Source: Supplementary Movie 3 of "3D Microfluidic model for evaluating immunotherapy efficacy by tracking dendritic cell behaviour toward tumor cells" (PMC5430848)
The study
The authors build a microfluidic chip linking an immune compartment to collagen-filled tumour compartments, and track how human dendritic cells (monocyte-derived, conditioned with interferon-alpha: IFN-DCs) behave toward SW620 colorectal cancer cells.

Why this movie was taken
It puts both sides of the competition set-up next to each other, edited from Supplementary Movies 1 and 2. Left panel: side with untreated cancer cells (3D-NT SW620). Right panel: side with cancer cells pre-treated for 48 h with romidepsin plus interferon-alpha (3D-RI SW620). In each panel the tumour chamber (SW620 in type I collagen) is on the outer side, the narrow parallel connecting-channels (200 µm long, 12 µm wide) are in between, and the edge of the central immune-chamber, loaded with floating IFN-DCs, is on the inner side. Brightfield, no fluorescent stain, 4x objective; images taken every 2 min over 72 h, with hours printed at the top. No scale bar.

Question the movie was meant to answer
How do IFN-DCs move over 72 h when untreated and drug-treated cancer cells are on opposite sides, and does their behaviour differ between the two sides?

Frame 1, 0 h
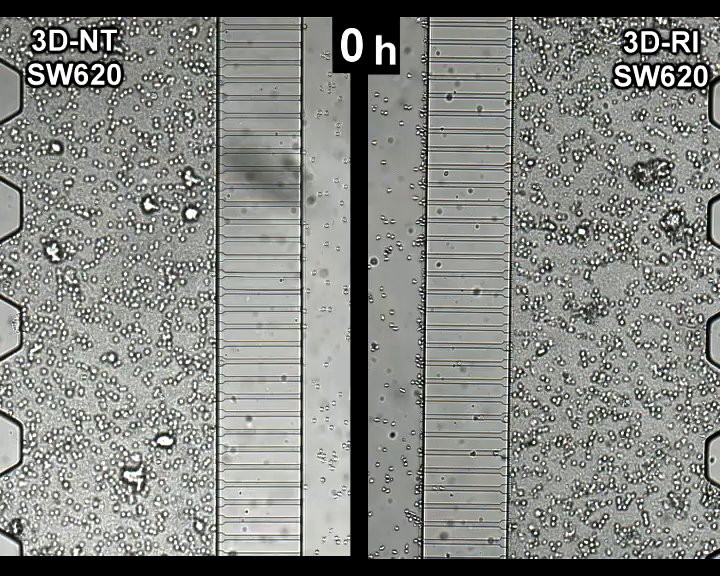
Human IFN-DCs, monocyte-derived antigen-presenting cells, are being offered two tumours at once: untreated SW620 cells on one side and romidepsin-plus-interferon-treated cells on the other. DCs crawl by actin-driven, amoeboid movement and can follow gradients of chemokines and danger signals; in other work, dying tumour cells release cues such as ATP and HMGB1, and DCs engulf them to present their antigens. Romidepsin, a histone deacetylase inhibitor, combined with interferon probably makes SW620 cells stressed and more immunogenic. Soluble cues can diffuse through the 12 µm channels, which are close to a DC's own width, so reaching a tumour requires cells to pass through in confinement. The test is whether DCs favour one side, then enter the collagen and contact cancer cells.

At 0 h, SW620 cells on both sides are mostly round, separate or in small groups, at broadly similar density, with a few larger clumps; drug damage is not evident from shape alone. The DCs are small, rounded and scattered in the immune chamber, and I see no clear invasion of the channels. More already lie along the channel entrances facing treated cells, but this probably reflects loading flow, so it is a starting bias rather than evidence of attraction.

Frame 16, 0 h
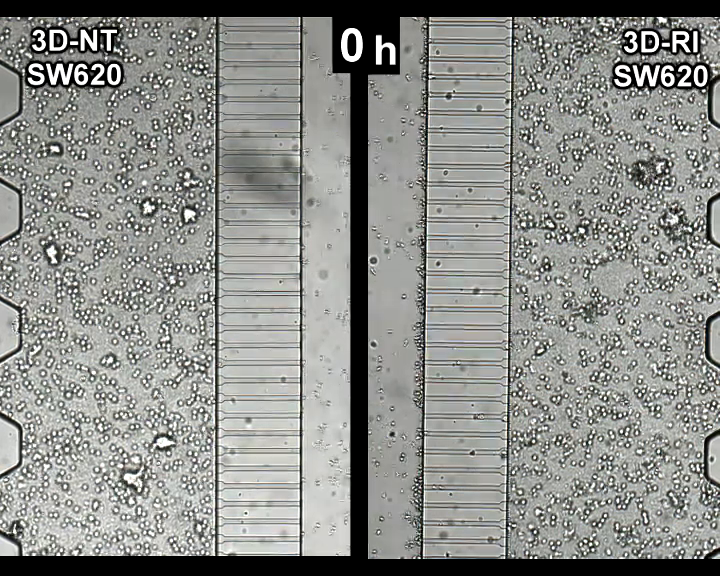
The IFN-DCs on the treated-tumour side are collecting against the channel entrances within the first half hour. Most arrive in about 25 minutes: the chamber some 100–200 µm from the wall thins out, while the cells along the wall build from a broken line into a nearly continuous, locally piled-up row. On the untreated side the DCs stay scattered and few are held at the wall.

The accumulating cells stay small and rounded, with no obvious stretching or crawling, and they arrive faster than most crawling cells would. A slight residual pressure difference after loading, carrying floating cells toward the treated side, therefore explains the pile-up best, although early chemotaxis is not excluded. A small object near the tumour end of one treated-side channel also disappears, but I cannot tell whether it was a cell or debris.

I see no clear wave of DCs entering the channels. SW620 cells on both sides keep their places and shapes, so the early asymmetry lies in DC supply, not yet in tumour contact.

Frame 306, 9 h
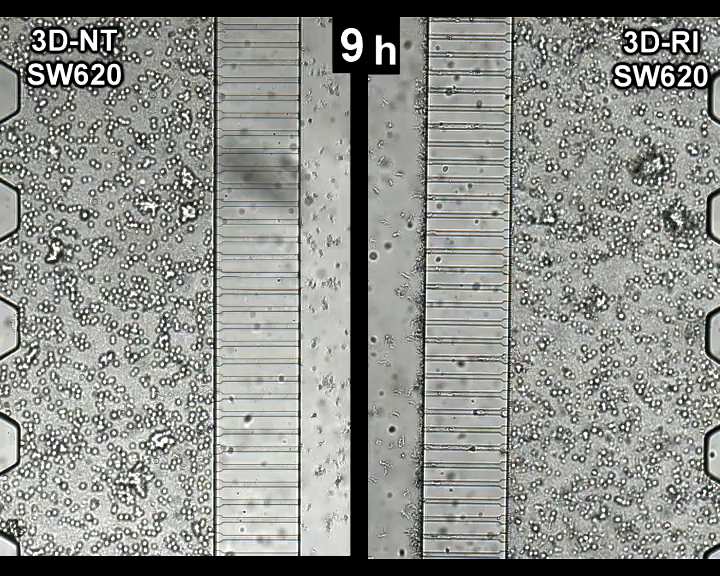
The IFN-DCs have switched from floating to crawling, and on the treated-tumour side they are now entering the channels and reaching the tumour. The first stretched cells enter at about 1 h. One of them crosses the whole 200 µm channel in a little under 2 h, about 2 µm per minute, and another cell appears to emerge into the collagen at about 3 h. That steady pace and squeezed shape fit active, actin-driven crawling, so loading flow may account for the initial pile-up but not for this passage. By 9 h most channels hold cells, the wall row has become an irregular fringe, and a few thin, textured cells lie just inside the tumour-side mouths among the round SW620 cells. They are probably DCs; contact cannot be confirmed.

On the untreated side, DCs have also elongated, formed loose groups and begun to gather nearer the wall, so they can move, yet their channels stay almost empty. This fits a stronger attractant from treated cells, though the larger starting supply at their wall still favours entry.

SW620 cells mostly hold position in the collagen. Some untreated clumps loosen at their edges, perhaps through cell spreading; treated cells show no widespread break-up.

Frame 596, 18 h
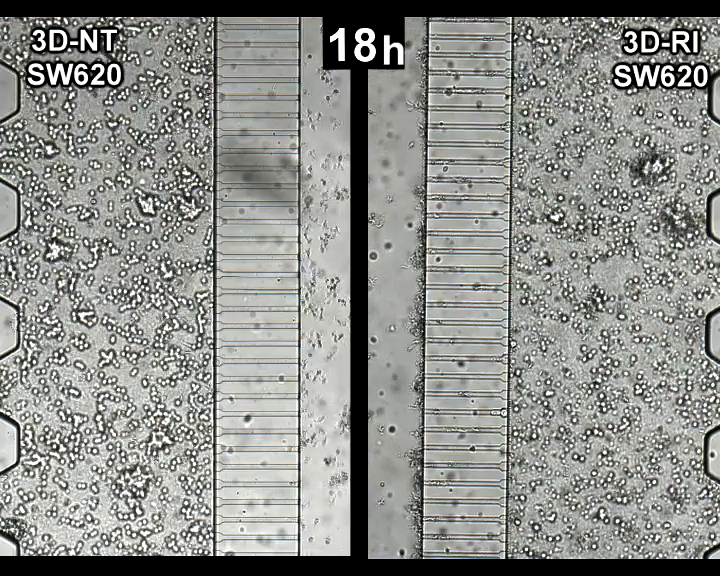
The IFN-DCs on the treated-tumour side keep entering the channels, and traffic now outweighs first entry: by 18 h nearly all channels hold stretched cells, several in end-to-end files. Their positions shift while the files persist, as expected of cells crawling individually through a gap near their own width. A follower may be helped by a cell ahead, but that is a guess. The fringe at the entrances gathers into clumps, so DCs probably arrive faster than they pass through. Beyond the tumour-side mouths, a few thin cells change shape and place within minutes while the round SW620 cells beside them stay put. They are probably DCs now crawling in the collagen.

On the untreated side, DCs drift toward the tumour wall and cluster there. The strip within about 50 µm of it is now at least as crowded as on the treated side, yet the channels stay almost empty. Being near an entrance is therefore not enough, and local supply no longer explains the difference, which favours a weaker cue there.

Untreated SW620 cells join into more chains and irregular groups, probably through adhesion, spreading and perhaps division. Treated cells stay mostly round and separate, consistent with drug-restrained growth, although death is not evident.

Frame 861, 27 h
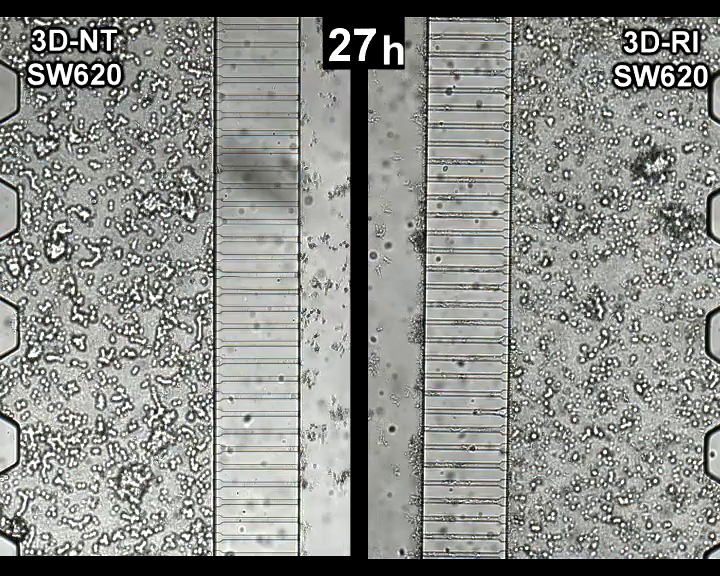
The IFN-DCs on the treated-tumour side have moved from a building rush into sustained traffic: almost every channel holds stretched cells or files, with only a modest rise in occupancy since 18 h. At the entrances, the once continuous fringe has drawn into denser clumps with thinner stretches between them, so DCs are probably adhering to one another as well as queuing. More elongated, separate DCs also crawl in the chamber beside them, perhaps recruits from deeper in the chamber or cells leaving the wall.

The crossing cells are now populating the tumour. Just inside the treated-side mouths, thin textured cells change shape between successive images, and this rapid activity is about twice that at the untreated mouths. The SW620 cells around them move slowly, so these are probably DCs crawling through collagen.

On the untreated side, DC clusters repeatedly shift, loosen and regroup near the wall, but the channels remain almost empty. These cells are motile, which argues against immobility as the reason they stay out.

Untreated SW620 cells gradually lengthen their chains and irregular clusters. Treated cells remain rounder and more dispersed, though some small groups tighten; widespread death is not seen, and DC contact cannot be confirmed.

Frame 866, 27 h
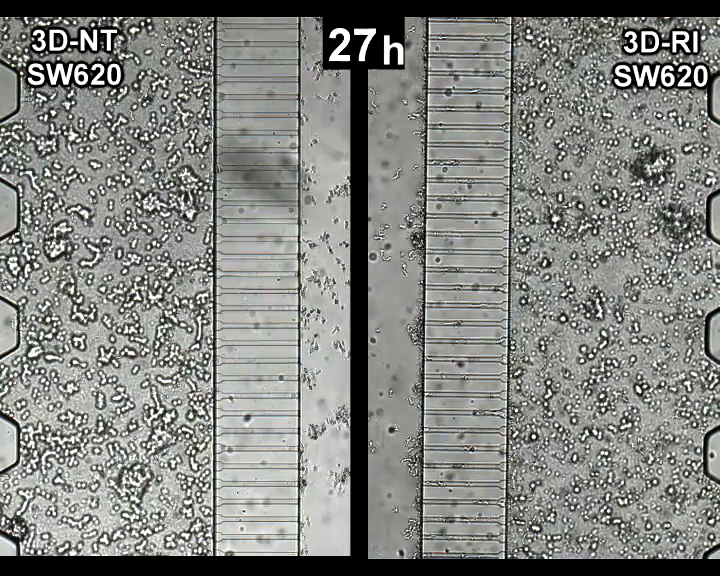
The IFN-DCs on the treated-tumour side are still travelling through the channels, but several long files have given way to shorter groups or isolated cells with clear gaps between them. The recording breaks here: both sides jump slightly in position and focus at once, so this is a before-and-after difference across an unknown pause, not a timed event. The tumour colonies still match closely, so the pause was probably not many hours. Handling of the chip could also have disturbed cells.

At one tumour-side mouth, stretched DC material now fills the channel end and widens into the flared exit, as expected of a cell or short file leaving confinement. Cells elsewhere may have exited into the collagen or backed into the immune chamber.

Beside the entrance clumps, more elongated DCs lie loose in the chamber, so these are gatherings of motile cells that exchange members, or that were shaken loose during the pause.

Untreated-side DCs also loosen and regroup, yet their channels remain almost empty. SW620 organisation changes little on either side, with no clear sign of DC-driven killing.

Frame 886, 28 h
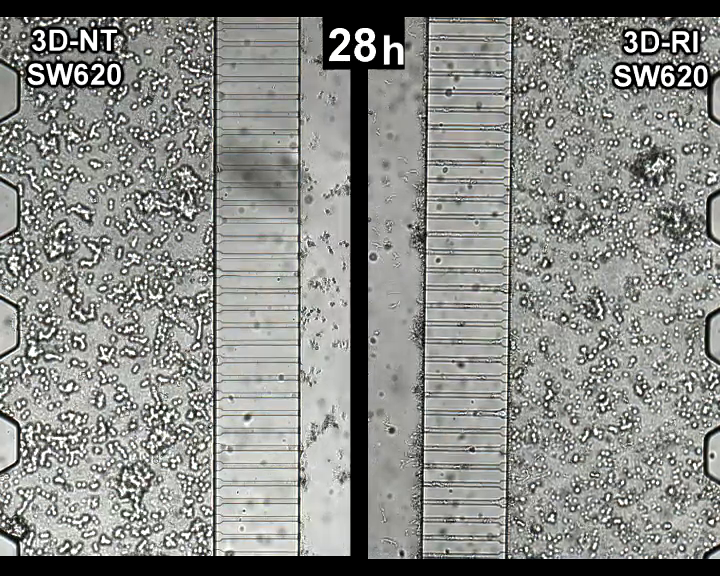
The IFN-DCs on the treated-tumour side continue to turn over within the channels, as expected of cells crawling one by one. The broad file near one tumour-side mouth first shifts toward the exit, then stretches into a thinner line, and by 28 h that stretch is largely clear. This favours release into the tumour compartment over retreat for at least this file. Its members cannot be followed individually, but thin cells that reshape within minutes are scattered among the SW620 cells beyond the mouths, where such emerged DCs would be expected. Other channels hold mostly single cells or short groups.

At the entrances, the loose, looping cell outlines draw into a finer fringe packed against the wall. In the chamber beside it, a gathering of DCs briefly tightens, then separates into elongated crawlers, so these clusters are transient contacts and not fixed aggregates.

Untreated-side DCs also rearrange, one cluster drawing out into a strand, but their channels stay nearly empty. SW620 cells show no clear change on either side, so DC arrival has produced no visible killing.

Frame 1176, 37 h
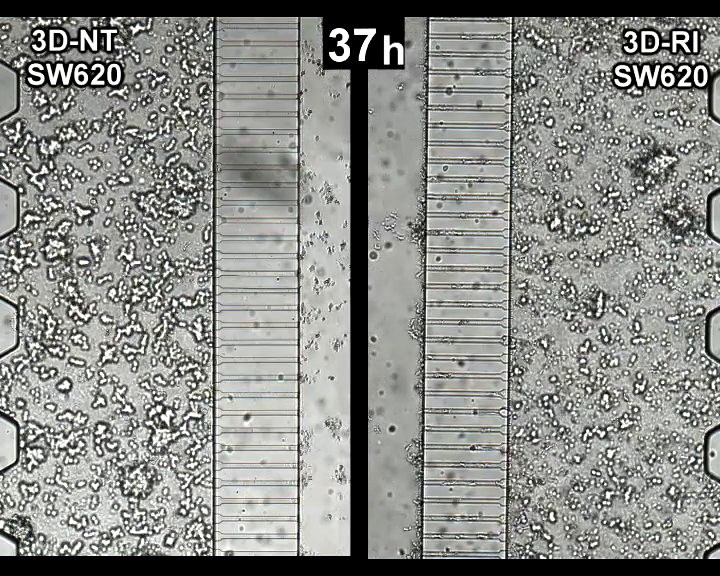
The IFN-DCs are now spreading through the collagen on the treated-tumour side. Thin, textured cells crawl and coil among the SW620 cells beyond the channel mouths, changing shape between successive images while their round neighbours barely move. This rapid activity is three to four times that at the untreated mouths and falls off with depth, reaching roughly 150 µm, as expected of cells entering through the channels and spreading outward. Without a label their identity rests on shape, speed and where they appear; some pass against SW620 cells, but engulfment cannot be judged.

Many treated-side channels stay occupied, so the thinning near 27 h was not the end of traffic. Fewer elongated crawlers remain in the chamber beside them, while clumps persist at the entrances, so local supply is probably falling. Untreated-side DCs break up and regroup near their wall, yet their channels stay nearly empty: the larger tumour mass has not drawn them in.

Untreated SW620 cells build multicellular colonies. Short chains and pairs thicken into lobed, branching groups that keep their place, so local division with cell–cell adhesion is more likely than migration. Treated cells also begin to form small tight groups, but most remain small, round and separate, consistent with restrained proliferation.

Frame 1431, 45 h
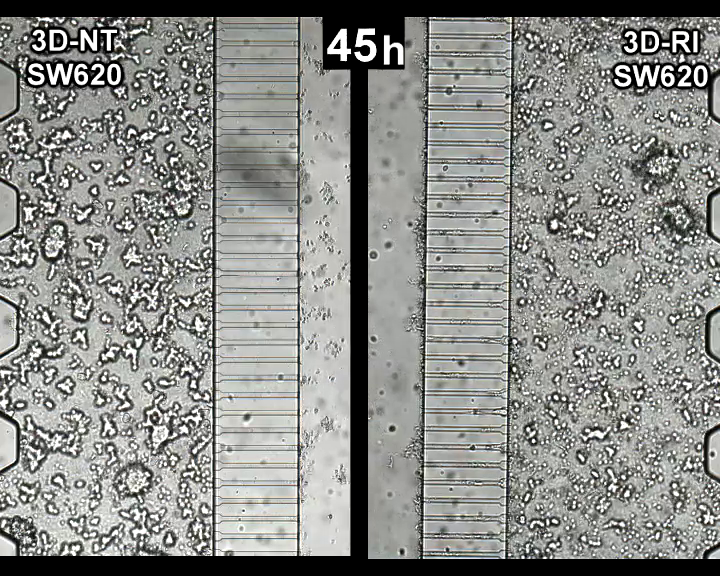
The IFN-DCs that crossed to the treated side are now working deeper into the tumour. Rapid crawling activity that was concentrated near the channel mouths at 37 h has risen about 140–230 µm inside, where it is nearly twice that at the same depth on the untreated side. Single thin cells twist between the SW620 groups from image to image. This outward spread is what amoeboid cells moving through collagen should produce. Behind them, the entrance fringe thins and the loose gathering in the chamber disperses, while stretched cells still occupy many channels, so supply is shrinking as transit continues. Untreated-side DC groups regroup only locally, and their channels stay nearly empty.

The untreated SW620 cells are compacting as well as growing. Zigzag chains and branched groups draw in to blocky, lobed colonies with clearer collagen between them, and one cluster near the outer pillars becomes a smooth, rounded mass by 45 h. Cells are probably pulling together through adhesion and actomyosin tension while division adds bulk; individual divisions are not resolved.

Treated cells mostly remain in small groups, but their two largest clumps also round up, so the drugs have not abolished cohesion or contractility. Rounding occurs on both sides, so it is not evidence of DC attack.

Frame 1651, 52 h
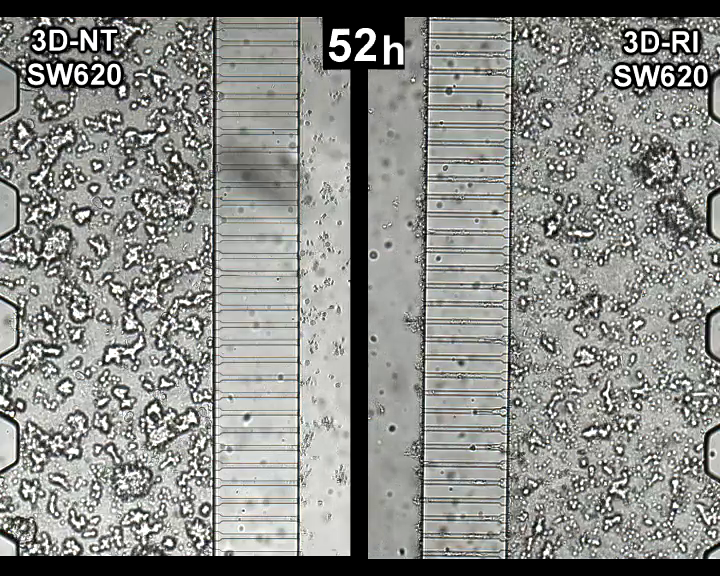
The untreated SW620 colonies are now joining neighbours as well as compacting. Near the lower channels, a central knot and its side branches gradually fill in to one broad, wedge-shaped mass, while nearby chains bridge into longer, bent strands. Cell–cell adhesion and tension probably pull neighbours together as division closes the gaps. The smooth mass by the outer pillars becomes lobed again, and a lower colony grows more ragged, so the rounding noted at 45 h was a passing shape, not stable spheroid formation. Shedding or surface motility could cause this.

On the treated side, more small groups lengthen into short chains, a slow gathering that continues from before 45 h, and the two large clumps roughen. Groups remain much smaller than untreated colonies, so growth still looks restrained. Thin, probably dendritic cells keep crawling between them, about as actively as at 45 h, without visible break-up of the groups they pass; DC attack cannot be inferred.

Treated-side IFN-DCs leave a thinner entrance fringe with a few residual clumps, and channel occupancy is lighter, consistent with a dwindling supply. Untreated-side DCs regroup locally, some as separate round cells, but their channels stay nearly empty.

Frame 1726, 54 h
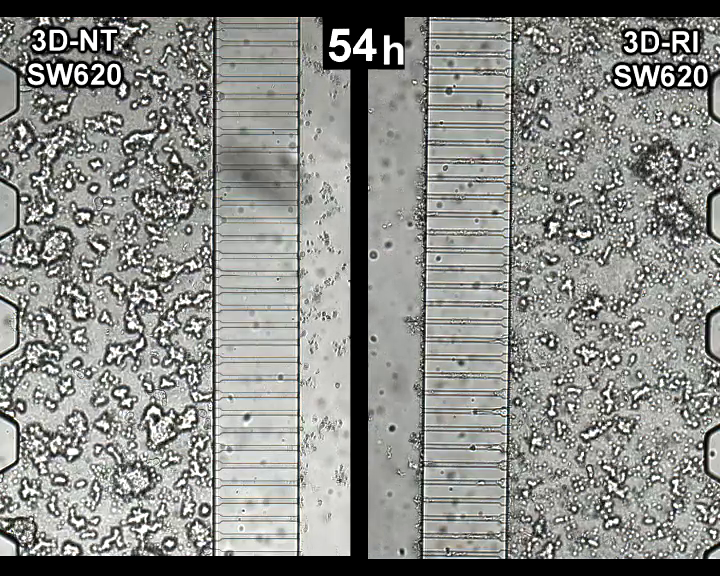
The untreated SW620 colonies are remodelling more than expanding over these two hours. The wedge-shaped mass near the lower channels draws in its ragged edge and becomes a tighter, more sharply outlined block, while the bent strand above it thins at its curve without clearly breaking. Both changes are gradual and fit actomyosin tension pulling cells together through their adhesions, which can also stretch a weak bridge. A colony nearer the upper channels instead becomes looser and more granular, so joining is not a one-way process. Shedding or cells rolling over one another could explain this, but death is not resolved.

Treated SW620 cells change little: small groups shift shape, and the two large clumps stay rough-edged.

On the treated side, stretched IFN-DCs still occupy scattered channels, and a few loose cells now lie near the thinned entrance fringe. Supply is therefore low but probably not exhausted. Untreated-side DCs again regroup locally while their channels stay nearly empty, so the side difference persists, with no visible DC-driven killing.

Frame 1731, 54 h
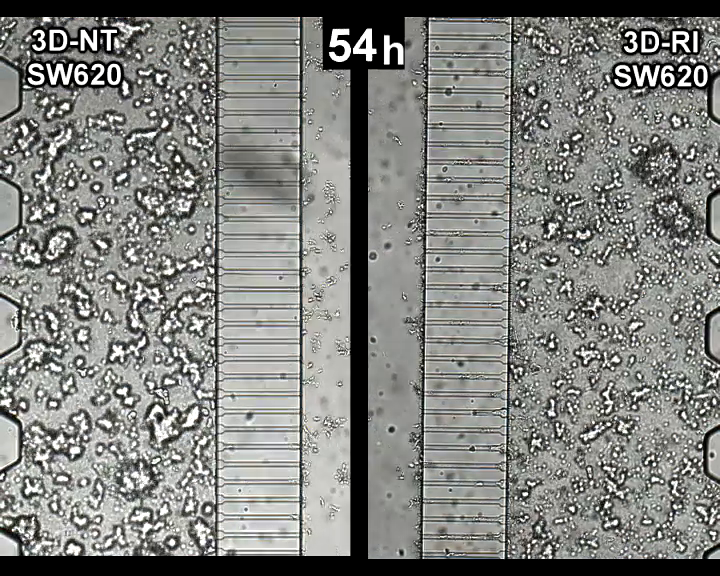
The SW620 cells and IFN-DCs show little that can be read as timed behaviour here, because the recording breaks again: both sides jump in position and focus at once while the clock stays at 54 h. The untreated colonies look brighter and more heavily outlined, and the untreated-side DCs brighter and rounder, but both keep the same neighbours, so this is not compaction, rounding or death. The wedge-shaped mass holds its lobes, and the bent strand stays narrow at its curve without a clear break, so its adhesions probably still carry the load.

Several thin-outlined cells beside the wedge become sharper. They were already faintly visible, so they are probably flattened cells in another plane, perhaps spread on the chamber floor. Their identity is uncertain, and they are not evidence of DC arrival.

The treated-side immune chamber does differ across the break: a few elongated DCs now lie loose where the chamber was almost clear. They may have crawled in during the pause or been freed from the entrance clumps by handling. Scattered channels stay occupied, and the treated SW620 cells are essentially unchanged. Untreated-side channels remain almost empty.

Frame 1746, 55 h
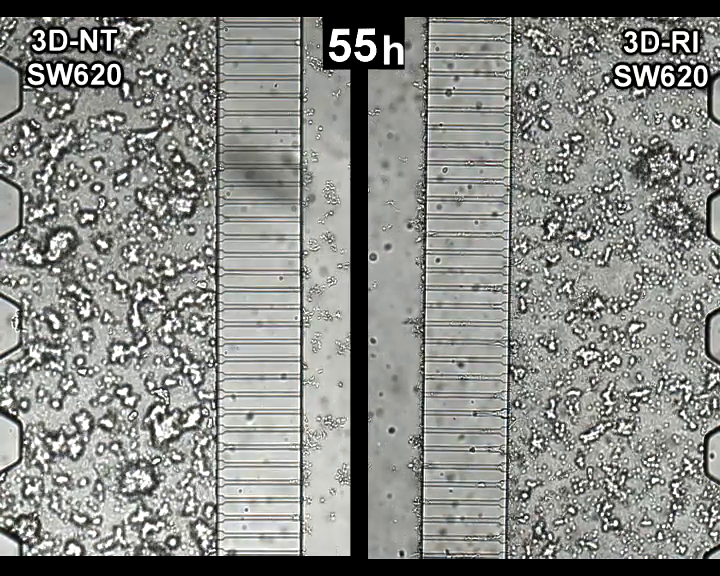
The IFN-DCs on the treated-tumour side are now split between cells that hold position and cells still on the move. Two short files midway along their channels barely shift, while higher up a file lengthens toward the tumour end. This supports the earlier suspicion that some DCs stall, perhaps pausing in confinement or losing drive; death inside a channel cannot be excluded.

In the chamber, several loose DCs crawl and change shape from image to image, and a slender process briefly reaches from an entrance clump and draws back, so the residual cells remain motile. Beyond the tumour-side mouths, slim, wavy cells bend and move among the round treated SW620 cells within minutes. They are probably DCs that crossed earlier and are still patrolling the collagen. Some lie against SW620 groups, but lasting contact or uptake is not resolved.

Untreated-side DCs keep their loose groups beside nearly empty channels. SW620 colonies on both sides hold their arrangement; the altered outlines of untreated cells follow focus, not death.

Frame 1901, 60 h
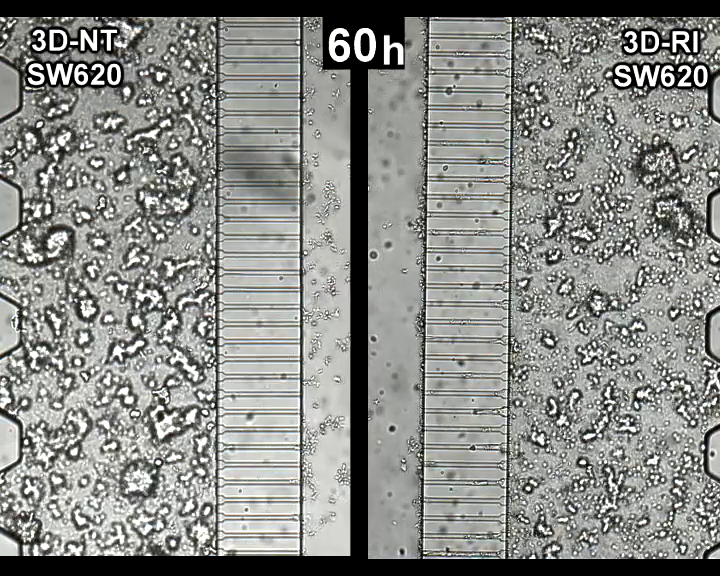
The untreated SW620 colonies are under enough tension that one bridge has now probably given way. The lower arm of the bent strand pulls clear of its upright part by about 57 h and stays a separate, compact rod, so its adhesions did not all last. Nearby, small groups draw into a thicker diagonal chain toward the channels, and the wedge-shaped mass tightens to a blocky outline around a small gap. Colonies are therefore trading partners as they contract.

The thin-outlined cells beside the wedge are also active: one elongates and looks pinched, while another, by the rounded colony below, becomes circular late on. Division or loosened attachment could explain either.

The two large treated clumps regain denser, sharper borders, so cohesion persists, and small treated groups go on lengthening into chains.

On the treated side, rapid crawling near the tumour-side mouths declines while it holds steady deeper in the collagen, as expected if fewer IFN-DCs arrive and those inside disperse. Scattered channels stay occupied, with a sparse entrance fringe and few loose cells. Untreated-side DCs regroup locally beside nearly empty channels. DC-driven killing remains unresolved.

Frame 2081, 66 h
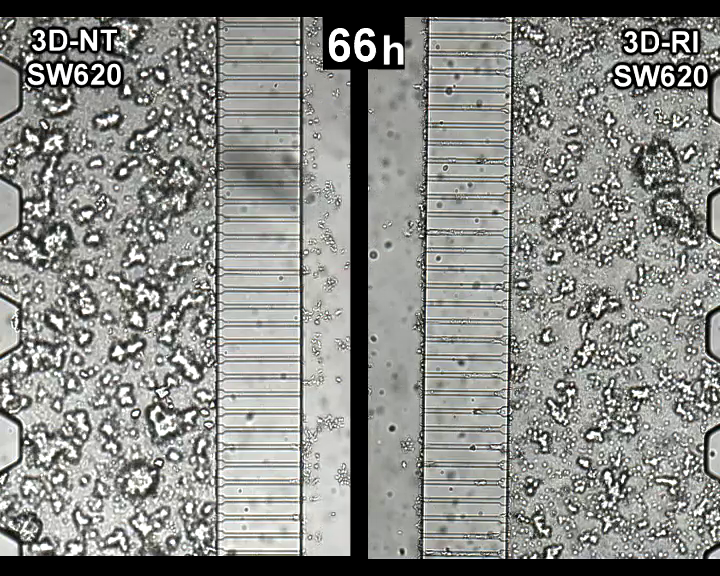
The SW620 cells are still reorganising on both sides. Treated cells continue the slow, steady gathering that became visible soon after 30 h: small groups draw into irregular clusters and chains with clearer collagen between them, including a mid-chamber group that becomes broader and star-shaped. The two largest treated clumps widen until only a narrow gap separates them. Retained adhesion and contractility could gather existing cells without much division, so this need not mean recovery from the drugs, though some renewed proliferation is possible.

Among untreated cells, the curved colony by the outer pillars loses its smooth hook and becomes a rough, lobed mass, while the colony near the upper channels looks more granular. Surface rearrangement or shedding fits both. Beside the wedge, several thin-outlined cells now appear as separate ovals, probably rounding as they detach or prepare to divide; their identity remains uncertain.

Treated-side IFN-DCs still occupy scattered channels, but few remain in the chamber, and one entrance clump has rounded up slightly away from the wall. Rapid crawling inside the tumour is weaker than at 60 h. Untreated-side DCs regroup beside nearly empty channels. DC-driven killing is still unresolved.

